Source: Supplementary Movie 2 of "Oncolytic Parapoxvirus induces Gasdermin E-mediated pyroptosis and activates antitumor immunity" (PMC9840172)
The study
The authors treat tumour cell lines, tumour-bearing mice and human tumour samples with the oncolytic parapoxvirus ORFV (Orf virus), or with gene-deleted versions of it, and ask how infected tumour cells respond and what this does to antitumour immunity.

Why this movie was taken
It follows individual living mouse B16 melanoma cells in culture infected with the recombinant ORFV-∆120-EGFP (MOI = 1), in which the viral gene ORFV120 is replaced by EGFP. Green is EGFP made from the viral genome in infected cells; it is not fused to a cell structure. The frames appear to be a single panel with green fluorescence laid over a grey transmitted-light image. In related experiments propidium iodide (red, enters cells whose membrane is no longer intact) was in the medium; whether it is shown in this movie is not stated. The description gives 26 h of virus challenge, but not whether this is the start, end or length of filming. Frame interval and scale are not given, and no clock or scale bar is visible in the two frames checked.

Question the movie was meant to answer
What happens over time to infected, EGFP-expressing cells and to their green signal?

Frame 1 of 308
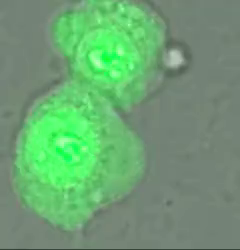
Two B16 melanoma cells, touching each other, are already making viral protein while still holding their contents. ORFV is a poxvirus, and poxviruses are known to transcribe and copy their DNA in the cytoplasm using their own enzymes, while borrowing the host's ribosomes. EGFP here replaces ORFV120, so its signal reports viral gene expression rather than the position of virus particles.

EGFP is soluble and small enough to enter the nucleus through its pores, and it fills both cells out to their edges. It is brightest over the large round nuclei, especially in the lower cell, probably through nuclear accumulation plus greater cell thickness there. The structured patches inside are probably nucleoli.

The same solubility makes EGFP a leak test: an intact plasma membrane retains it, whereas rupture should let it escape. The movie can therefore ask whether infected cells die by lysis, with swelling and sudden loss of signal, or shrink and fragment while keeping it.

For now the cells look broadly spread, with clear nuclear outlines, retained EGFP and no obvious propidium iodide signal. The upper cell's rounded lobes could be ordinary protrusions or early blebs; one frame cannot decide. The small EGFP-negative body beside it may be debris.

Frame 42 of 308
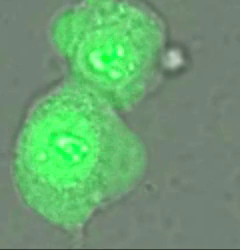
Both infected cells are holding steady: their plasma membranes still retain soluble EGFP, and neither cell swells, shrinks or detaches. The EGFP level shows no clear rise or fall, so any new synthesis from the viral genome is probably small over this interval or roughly balanced by turnover and bleaching. No propidium iodide signal appears, though the dye may not be shown here.

The nuclei stay large and round, and their presumed nucleoli keep the same shape and arrangement, with no sign of condensation or fragmentation. The surrounding cytoplasmic granules change in fine texture, perhaps from organelle movement, though image noise could contribute.

The upper cell's lobes persist in place. Active blebs in other cells usually grow and retract within a minute or two, so stable lobes fit ordinary protrusions better, although the unknown frame interval limits that argument. The lower cell also keeps its thin basal process, probably an adhesive tail or retraction fibre. Death, if it comes, has not visibly begun.

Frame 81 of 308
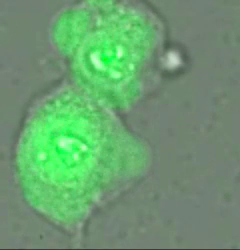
The lower infected cell is narrowing its broad side lobe, while both cells' thin edges lose visible EGFP in one sudden step. The lobe's width falls by about a quarter over the interval, partly in that step and partly afterwards, and its end becomes blunter, so some retraction is probably real.

The step itself is harder to read as contraction. Both cells lose 6–7% of their EGFP-filled area and 10–15% of their detected EGFP together, and the transmitted-light texture of both nuclei changes at the same instant. A shift of focal plane would do this, because thin margins drop out first. The upper cell's EGFP-poor margin facing the small EGFP-negative body is therefore probably a thin lamella that is still attached, seen at a different level, rather than cytoplasm freshly drawn inward.

Fluid-filled blebs open to the cytoplasm should instead fill with EGFP. No EGFP appears in the surrounding medium and the presumed nucleoli keep their arrangement, which argues against rupture. Early shrinkage of the kind seen in apoptosis cannot be claimed from one shared step, though the lobe's narrowing is compatible with it.

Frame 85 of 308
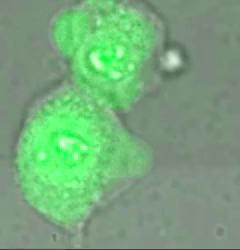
Both infected cells look essentially unchanged over this short interval, and their plasma membranes still hold soluble EGFP. The upper cell's EGFP-poor margin stays about as wide as before. The lower cell's side lobe keeps its width and its tip rounds with at most a very slight reach outward, while the faint strip beneath it persists. That could be ordinary edge movement or cytoplasm shifting locally, but it is too slight to call a bleb, and the interval is too short to say whether the lobe's narrowing has paused.

The cells' apparent brightening does not show new viral expression, because the cell-free background brightens with them. Their cytoplasm looks more granular, but the image also sharpens, so vacuole formation or organelle swelling cannot be inferred. The presumed nucleoli keep their arrangement, with no visible nuclear collapse or rupture, so neither cell has yet committed visibly to one form of death.

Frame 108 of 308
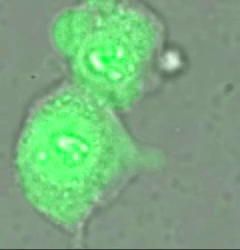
The lower infected cell is remodelling its edge, turning its broad side lobe into a slender process. The lobe's flanks draw in steadily and become concave, while its tip advances outward, so retraction around a fixed adhesion cannot explain the change alone. Probably the cortex contracts along the flanks while cytoskeletal growth or displaced cytoplasm extends the tip. The small reach outward in the previous note now looks like the start of this reshaping rather than a brief pause, and the tapering form argues against a pressure-driven bleb, which typically rounds up.

Soluble EGFP still enters the process, showing that its cytoplasm remains continuous with the cell body; its weaker signal there probably reflects thinness. The EGFP-poor strip below the lobe becomes more exposed as the lobe narrows.

The upper cell barely changes. Both nuclei keep their presumed nucleoli and neither cell loses EGFP abruptly, so this is local shape change without visible lysis or apoptotic fragmentation.

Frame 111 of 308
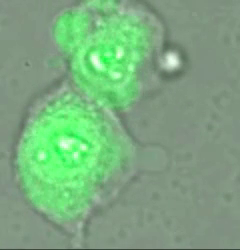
Both infected cells abruptly lose visible EGFP from their thin parts after holding steady, but this is probably a change in the level being imaged rather than cytoplasm withdrawing. Detected EGFP falls by about 15–20% in the two cells at once, including away from the edges, while the outlines seen in transmitted light stay nearly in place and the texture of both nuclei shifts. Two separate cells are unlikely to contract or leak in the same instant, and the medium shows no matching rise in EGFP.

The lower cell's process changes most, losing nearly all its EGFP and showing a clear, rounded, thin-walled tip. The upper cell's empty margin widens and a cleft deepens beside its lobe, as expected where cytoplasm is thin.

The rounded tip weakens my previous argument against a pressure-driven bleb. It could be an early membrane balloon, as seen in pyroptosis elsewhere, but an open balloon should fill with EGFP unless it is very thin, sealed off, diluted by entering fluid or lying off the fluorescence plane. Both cell bodies stay strongly EGFP-positive and their presumed nucleoli keep their arrangement, so wholesale leakage has not occurred; slight local leakage cannot be excluded.

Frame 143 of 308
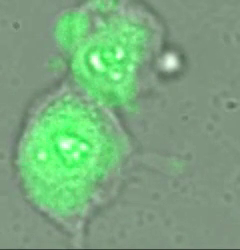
The lower infected cell lengthens its process, and then EGFP-positive cytoplasm appears at the tip. The clear, rounded process first narrows at its neck and roughly doubles in length. Late in the interval its rounded end gives way to a slender extension with a small EGFP-positive tip. This steady advance weakens the explanation that contraction merely exposed a fixed, attached edge; pressure-driven flow or cytoskeletal growth could push it.

Soluble EGFP concentrated at the tip implies membrane-enclosed cytoplasm, because free protein would diffuse away. The faint stalk may simply be too thin to show signal, or the tip may be pinching off. In the same late step, the upper cell gains a small EGFP-positive bud at its lower corner, which persists, perhaps a bleb or a detaching fragment.

Just before this, both cells lose about a tenth of their detected EGFP together and their EGFP-filled margins shrink. The shared timing makes another small focal shift more likely than leakage from both at once. The process growth and the buds fit early blebbing or fragmentation, but active protrusion could look similar. Both cells keep their presumed nucleoli in place and neither swells, so neither overt lysis nor nuclear breakdown is visible.

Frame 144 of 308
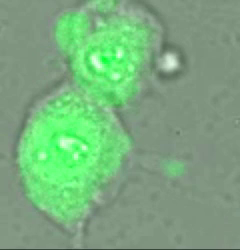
The lower infected cell's process tip becomes a brighter, rounder EGFP-positive bead on a nearly EGFP-free stalk. It is probably membrane-enclosed cytoplasm that is swelling or pinching off, though a very thin connection could remain.

EGFP also reappears abruptly toward both cells' edges. In the lower cell it fills the corner at the base of the process and reaches further toward the basal tail; the upper cell's EGFP-poor margin narrows beside the small EGFP-negative body. Both cells brighten together and the transmitted-light texture of both nuclei shifts at the same moment, so a change of focal plane is the best explanation, and the bead's brightening may owe something to it too. Either way, EGFP is still present in margins that looked empty, so they were not sealed-off balloons and had not leaked their contents away. Real cytoplasmic flow back into the edges cannot be excluded.

The upper cell's corner bud, which I described as persisting, has largely disappeared, perhaps reabsorbed or now out of plane. Both nuclei stay large and round, their presumed nucleoli stay in place, and strong EGFP retention argues against lysis.

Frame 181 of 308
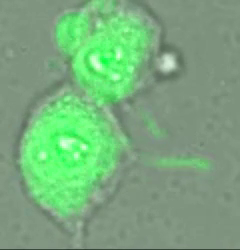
The lower infected cell sends out a long EGFP-filled tube, and the upper cell starts a second one. The lower cell's bead stretches steadily into a straight tube several times its former length. Its signal does not dim in proportion, so soluble EGFP is probably still flowing through the faint stalk, weakening my earlier pinching-off idea. The tube swings about its base between moments, so its tip is probably free in the medium. A second process appears near the upper cell's lower corner, first as a faint spot, then as a short rod; the bud I thought reabsorbed may have been its start.

Beaded apoptopodia, long thin protrusions of apoptotic monocytes (PMC4490561), could look like this, as could protrusions of living infected cells.

The upper cell's margin fills with EGFP again early in the interval, and both bodies then stay nearly constant. Only at the very end do both dim and lose EGFP from their edges together, with a shift in transmitted-light texture; this is probably focus, although the lower cell's lower margin had begun to empty slightly earlier. The presumed nucleoli stay in place and the bodies retain EGFP, showing no overt lysis.

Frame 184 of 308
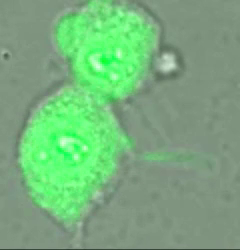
Neither infected cell visibly changes its outline, yet EGFP returns to both cells' edges in one abrupt step. The upper cell's cleft fills, so its side lobe rejoins the body without a visible gap, and its empty margin narrows. The lower cell's side corner and lower margins also refill. Both bodies brighten together by 14–25%, and the transmitted-light texture of both nuclei shifts sharply at the same instant, so a change of focal plane explains this better than simultaneous cortical relaxation. The EGFP loss that ended the last interval was therefore not a commitment to shrinkage.

The tubes change the opposite way. The upper one loses its EGFP but leaves a faint transmitted-light trace, while the lower one is now brightest near its base and fades toward its tip. These probably free-floating tubes lie at a different height from the cell edges, so they would leave focus as the edges enter it. EGFP draining back into the cells or local leakage is also possible. Strongly EGFP-positive bodies and unchanged presumed nucleoli argue against general rupture.

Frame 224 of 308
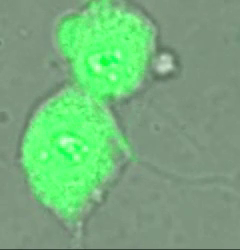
Both infected cells grow steadily brighter with EGFP while their bodies slowly draw in and the lower one keeps extending its tube. The brightening reaches the cytoplasm of both cells, amounts to roughly 10–15% in regions below the display's ceiling, and occurs over an unchanged background, so it is not a display change. Continued viral expression could produce it. So could concentration or thickening, because the lower cell's EGFP-filled area falls by about 8% and the upper's by about 4%. Sustained loss through membrane pores should have dimmed the cells instead, unless synthesis outpaced it.

The tube lengthens into a thin, wavy thread, and its EGFP-positive end reaches the edge of the view partway through. By the end the shaft is visible almost only in transmitted light, so it is probably too thin to hold much soluble EGFP. Its changing curves fit a flexible, unattached process, perhaps microtubule-supported. The upper cell's tube briefly shows EGFP again near its far end, then fades to a faint trace, which makes tilting out of focus more likely than drainage or leakage.

At the base of the lower tube, EGFP-rich cytoplasm gradually withdraws around a clear patch, a vacuole or a thinned lamella, leaving a narrow EGFP-positive strip leading to the thread. The presumed nucleoli stay in place, without visible lysis.

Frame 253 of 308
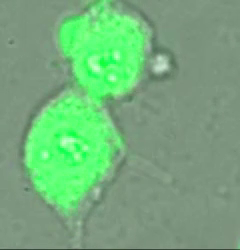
The lower infected cell pulls its long thread back into a shorter, thicker tube. Soluble EGFP first advances from the base into the near part of the thread. The far part then disappears from view, leaving a stout, EGFP-positive tube with a blunt end, which shortens further in successive images. Retraction with cytoplasm pooling in less length fits this best, though breakage of the far part, or tilting of it out of focus, could contribute.

By the end the tube is nearly EGFP-free, yet its broad, round-ended outline remains visible in transmitted light. Thinness, which I offered last time for the weak signal, therefore cannot be the whole explanation. EGFP may have drained back into the cell or leaked through a local tear, or the tube may have left the fluorescence plane.

Both bodies keep their EGFP, and the lower one continues to draw in slowly. The EGFP-poor margins along the upper cell's side and top widen mainly in one step, when both cells lose EGFP-filled area together and the texture of both nuclei shifts, so much of that widening is probably focus. The presumed nucleoli stay in place, and neither cell has visibly lysed.

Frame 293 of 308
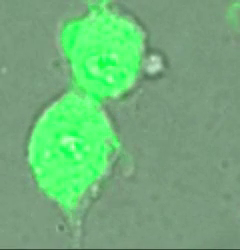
Both infected cells slowly contract as whole bodies, and their outer boundaries now move inward along with the EGFP-rich cytoplasm. Their EGFP-filled areas fall gradually by about 9% in the lower cell and 7% in the upper, without the sudden shared steps seen earlier, which fits rounding or volume loss. The small EGFP-negative body follows the upper cell's edge inward, so it is probably attached rather than loose debris.

The lower cell's tube regains EGFP, then fades as it shortens and swings down toward the body. The return of signal weakens the local-tear explanation; cytoplasmic flow and tilting out of focus remain possible, and retraction is now more likely.

The medium takes on a faint, even EGFP-channel signal from the middle of the interval. EGFP released from cells in or outside the view could do this, but the signal is no stronger beside these two cells, which do not clearly dim, and a drift in display balance would look the same.

The presumed nucleoli keep their arrangement but stand out less, perhaps because the cells thicken or the signal saturates. Neither cell balloons. EGFP-positive structures entering at the edge of the view, one with a dim centre, probably belong to other infected cells.

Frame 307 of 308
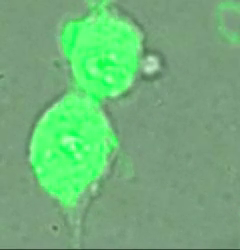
Both infected cells end the movie compact and strongly EGFP-positive, and neither has lysed. EGFP-rich cytoplasm pulls back from the lower cell's basal tail, leaving the EGFP-poor tail in place. Most of the loss of EGFP-filled area, about 3% in the upper cell and 6% in the lower, comes in one early step shared by both, with a small change in transmitted-light texture. Focus may therefore contribute, and both bodies then hold almost constant. Slow contraction seems to have levelled off, though the remaining interval is short.

The lower cell's tube first loses nearly all its EGFP while keeping a clear, blunt outline, then regains it as a soft-edged patch beside the body. It still holds or receives cytoplasm, so it has neither torn nor emptied for good; it is probably moving through the focal plane.

A separate EGFP-positive ring with a dark centre comes further into view, mostly in one step. I assigned it to another infected cell, but its origin is uncertain: it could be a hollow remnant, cytoplasm around a large vacuole, or a curled process.

Retained EGFP and steady presumed nucleoli favour retraction over rupture or nuclear fragmentation. Such shrinkage could precede death, but these cells have not visibly reached it.

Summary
ORFV, a poxvirus, is known to express its genes in the cytoplasm with its own enzymes and the host's ribosomes. Here, two B16 cells already contain soluble EGFP made from the viral genome in frame 1, so entry and the onset of expression came earlier. They are broadly spread and change little until about frame 42. The lower cell then narrows its side lobe and draws it into a process (frames 85–143), which carries an EGFP-positive bead at frame 144, becomes a long, flexible tube by 224, retracts by 253 and is a short stub by 307. From about 187 both bodies contract gradually: by 293 the lower cell's EGFP-filled area has fallen by about a quarter and the upper's by nearly a fifth, and then little more. EGFP also vanishes from and returns to thin margins in sudden steps, which probably reflect focus. The nuclei and presumed nucleoli stay recognisable, and the bodies keep their EGFP. Actomyosin tension, weakening adhesion and water loss are possible drivers. Vaccinia, another poxvirus, makes cells contract and bleb through RhoC–ROCK signalling, independently of apoptosis (PMC5425256); whether ORFV does so here is untested. Without a frame interval, these times are frame numbers only.

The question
The movie's description says EGFP leaks into the medium and the cells fade, as expected of pore-forming pyroptosis. These two cells do not show that plainly. Detected EGFP does fall between frames 68 and 143, but in steps shared by both cells, and it returns at 144 and 184. From 187 to 231 their cytoplasm brightens by roughly 13–20% over a constant background, so that rise is not display scaling; continued viral expression, concentration and thickening could each explain it. Much of the signal is saturated late on, so later loss inside the bodies could be hidden. After about 270 the medium's EGFP-channel signal rises evenly, which is compatible with EGFP released somewhere, but it is not stronger beside these cells and display drift could mimic it. Neither cell balloons, ruptures or fragments its nucleus, and no propidium iodide signal appears. In the companion movie of ORFV-infected NCI-H226 cells, by contrast, cells swell and then take up propidium iodide, most brightly in their nuclei. In pyroptotic macrophages, proteins of all sizes leave at similar rates (PMC10611922), so open pores should release EGFP. Small or repaired pores, or later death, cannot be excluded.

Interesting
First, the lower cell grows a long, flexible tube (frames 143–224), then retracts it. It could be an apoptopodium, like the beaded protrusions of apoptotic monocytes (PMC4490561), or an active protrusion of a living infected cell. I am confident in the extension and shortening, unsure of its identity. Tubulin and actin labels, inhibitors, and uninfected or UV-inactivated-virus controls would test this.

Second, the lower nucleus first outshines its cytoplasm, but by frames 224–307 the two look nearly equal. The nucleus is already at the display's ceiling in frame 1, so the cytoplasm's rise is real but the change in ratio cannot be measured. Unsaturated confocal stacks and photobleaching of nuclear EGFP would show whether the nuclear barrier changes.

Third, EGFP leaves and re-enters both cells' margins in the same instant (frames 68, 111, 144, 181, 184, 247). Coupled contraction is conceivable, but the transmitted-light texture of both nuclei shifts at each of these steps, so I favour a change of focal plane. Timestamped z-stacks with a membrane dye, with and without a myosin inhibitor, would distinguish these.

